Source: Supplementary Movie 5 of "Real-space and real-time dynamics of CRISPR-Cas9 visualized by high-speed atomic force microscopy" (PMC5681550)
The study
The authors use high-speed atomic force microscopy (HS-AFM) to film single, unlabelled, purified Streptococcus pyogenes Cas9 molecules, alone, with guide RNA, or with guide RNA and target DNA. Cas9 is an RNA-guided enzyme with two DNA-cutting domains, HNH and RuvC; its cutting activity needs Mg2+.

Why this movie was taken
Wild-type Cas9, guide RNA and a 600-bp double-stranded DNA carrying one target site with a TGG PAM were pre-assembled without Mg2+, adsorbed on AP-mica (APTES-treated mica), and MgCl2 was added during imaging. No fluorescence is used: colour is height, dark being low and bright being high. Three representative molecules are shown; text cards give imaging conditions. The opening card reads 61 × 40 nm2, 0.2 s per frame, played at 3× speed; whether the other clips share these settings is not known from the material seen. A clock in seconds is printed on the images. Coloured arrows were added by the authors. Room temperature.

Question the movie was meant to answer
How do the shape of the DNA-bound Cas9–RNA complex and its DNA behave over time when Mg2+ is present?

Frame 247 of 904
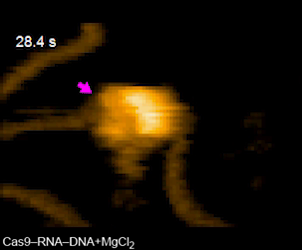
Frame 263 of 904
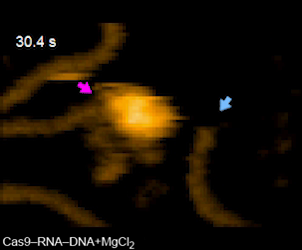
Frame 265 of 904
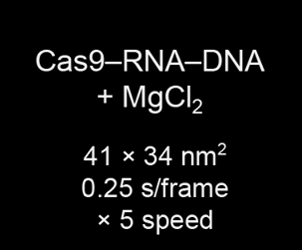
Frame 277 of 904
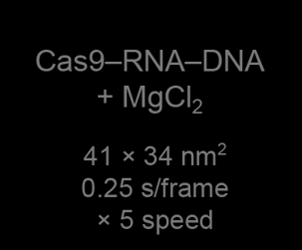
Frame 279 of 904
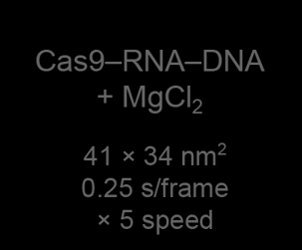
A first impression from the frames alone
The main shape change lies near the arm that is kept, not the arm that leaves. Seen in frames: in each molecule the region marked for its height change lies on the side of the retained arm (the side arm in molecule 1, the short arm in molecule 2, the arm at the blunt end in molecule 3), while the opposite arm is freed. Inference: if this moving part is HNH, its position relative to the two arms could show which side (PAM-proximal or PAM-distal) Cas9 keeps, which the notes leave open. Alternatively, the moving part is another domain near the retained duplex, and its shift loosens the far side at a distance. Three chosen molecules, with arrows placed by the authors, make selection bias possible.

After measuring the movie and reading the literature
Cas9's moving part faces the kept DNA arm
In three of three filmed Cas9 molecules the part that drops in height before release faces the DNA arm that stays attached, which the source paper already implies by placing the HNH domain at the PAM-distal side and reporting that the PAM-distal DNA is usually kept.

Cas9 bends DNA so that two arms leave the protein. The first reader noticed that the part of Cas9 that changes before release lies beside the arm that stays. What cannot be tested comes first: the DNA ends are out of frame, so the movie does not show which arm carries the PAM; no HNH-deleted protein was filmed; and the three molecules were chosen by the authors.

After aligning pre-release frames, each of 3 molecules shows one main spot that loses height. It points 20 to 25 degrees from the kept arm and 136 to 157 degrees from the leaving arm. The kept arm is nearer by about 5 nm in molecules 2 and 3, but by only 1.1 nm in molecule 1. Each label change taken alone, 19 of 19, gives the same side, and unrelated labels do so only 33 to 44% of the time. A label-free component finds the same spot. Two label-free measures in molecule 2, the SD maximum and late-minus-early frames, do not favour the kept arm.

Without Mg2+ or with dead Cas9, no arm leaves, so the pairing cannot be tested. Four molecules there show a spot toward one arm, but only one is convincing; one fails its null and two have five or fewer arrow frames. They suggest, and do not prove, that the position belongs to the bound structure rather than to cleavage.

The source paper supplies the explanation. It identifies the spot as HNH, draws it away from the PAM duplex (Fig. 4) and has it travel from the PAM-distal end to the cut site (Fig. 7c). After release it counts about 65% of 181 molecules on the non-PAM side and about 16% on the PAM side (Fig. 3d), and cites molecule 2's sequence as PAM-side loss. Together these predict the pattern; no sentence that I found joins them.

So the first interpretation, that HNH position relates to the side kept, is supported, but the question was already answered in print. The alternative, a different domain loosening the far side at a distance, is unsupported, though RuvC-PI and sometimes REC signals also change around release in several of six traces (Supplementary Fig. 4), and molecule 1 is visibly disturbed then. Cause is untested. What is left as new is a small measurement on three molecules. A later solution study, which I opened in passages, finds PAM-distal DNA leaving first (PMC12217974); that conflict about release order is more interesting than this geometry.

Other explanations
1. Chance plus selection: 3 chosen molecules, one-sided chance 1/8. With retention at about 80% PAM-distal (65 of 81), 3 of 3 is expected about half the time, so the sample cannot measure how general the rule is. About 5% as sole cause.
2. Another domain near the kept duplex, loosening the far side at a distance. The paper assigns HNH by fit to structures and GFP position. Its Mg2+ traces show HNH as the main fluctuating region before release, but RuvC-PI and sometimes REC also drop at or near release in several of six molecules, clearest in Mol 1, 4 and 6. So another domain is not the switching spot, but the whole complex changes at release. Nothing shows cause. About 4%.
3. Tip artefact or display scaling. Frame normalisation does not move the spot, and it returns to the high state in all three molecules. Rejected for the height switch, about 1%. The tip may affect which arm leaves: in molecule 1 the lower lobe smears and scan streaks appear around release, and the authors invoke tip-assisted release.

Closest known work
Nearest: PMC5681550 (opened, source). Same molecules; HNH assigned and retained side counted. Left as new: only the per-molecule measurement that the two coincide in these 3 clips.
PMC12217974 (opened, passages): cryo-EM and gels. PAM-distal product leaves before PAM-proximal; with a 20-nt guide both ends are tightly held. Opposite release order, in solution, no tip.
PMC9433323 (opened, passages): cryo-EM of R-loop growth; PAM-distal duplex in a channel formed by REC3, RuvC and HNH at the 10-nt stage. Same proximity, static, no arm release.
PMC13622844 (opened, passages): HS-AFM plus cryo-EM of other IscB/Cas9 enzymes; AFM simulation and DNA orientation used to name REC3 and HNH. No kept-arm test seen in the passages returned.
PMC9868570 (opened, passages): review of HNH motions and release; no AFM arm test seen.
PMC5680257 (opened, one keyword passage; abstract in search): HNH moves toward the cut site; no release data seen.
PMC5547770 (abstract only): smFRET of HNH states.

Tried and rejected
Unregistered on-off maps looked equidistant in molecules 1 and 3; drift and rotation blur them, so registered pre-release frames were used. A first registration script gave no output and was shortened. A first Movie 3 analysis masked the brightest protein pixels along with white lettering and gave false sites; discarded and redone.
Movie 3/4 weaknesses: clip 1 loss -182 does not beat its shift null (-240); clip 2 has 2 arrow frames; Movie 4 clip 2 has 5, with visible scan streaks; first-component correlation with the arrow is only -0.19, -0.42 and 0.16 in these (0.79 in clip 3). In clip 3 the spot is roughly 70 degrees from the nearer arm, so 'beside an arm' is loose there. Movie 4 clip 1 has no HNH arrow and was not measured.
A weak gain of height away from the loss could be HNH's new place, but scaling can give it too; nothing is drawn from it. An apparent common rotational order of spot and arms was read by eye from ring profiles, not tested, and is dropped as a claim.

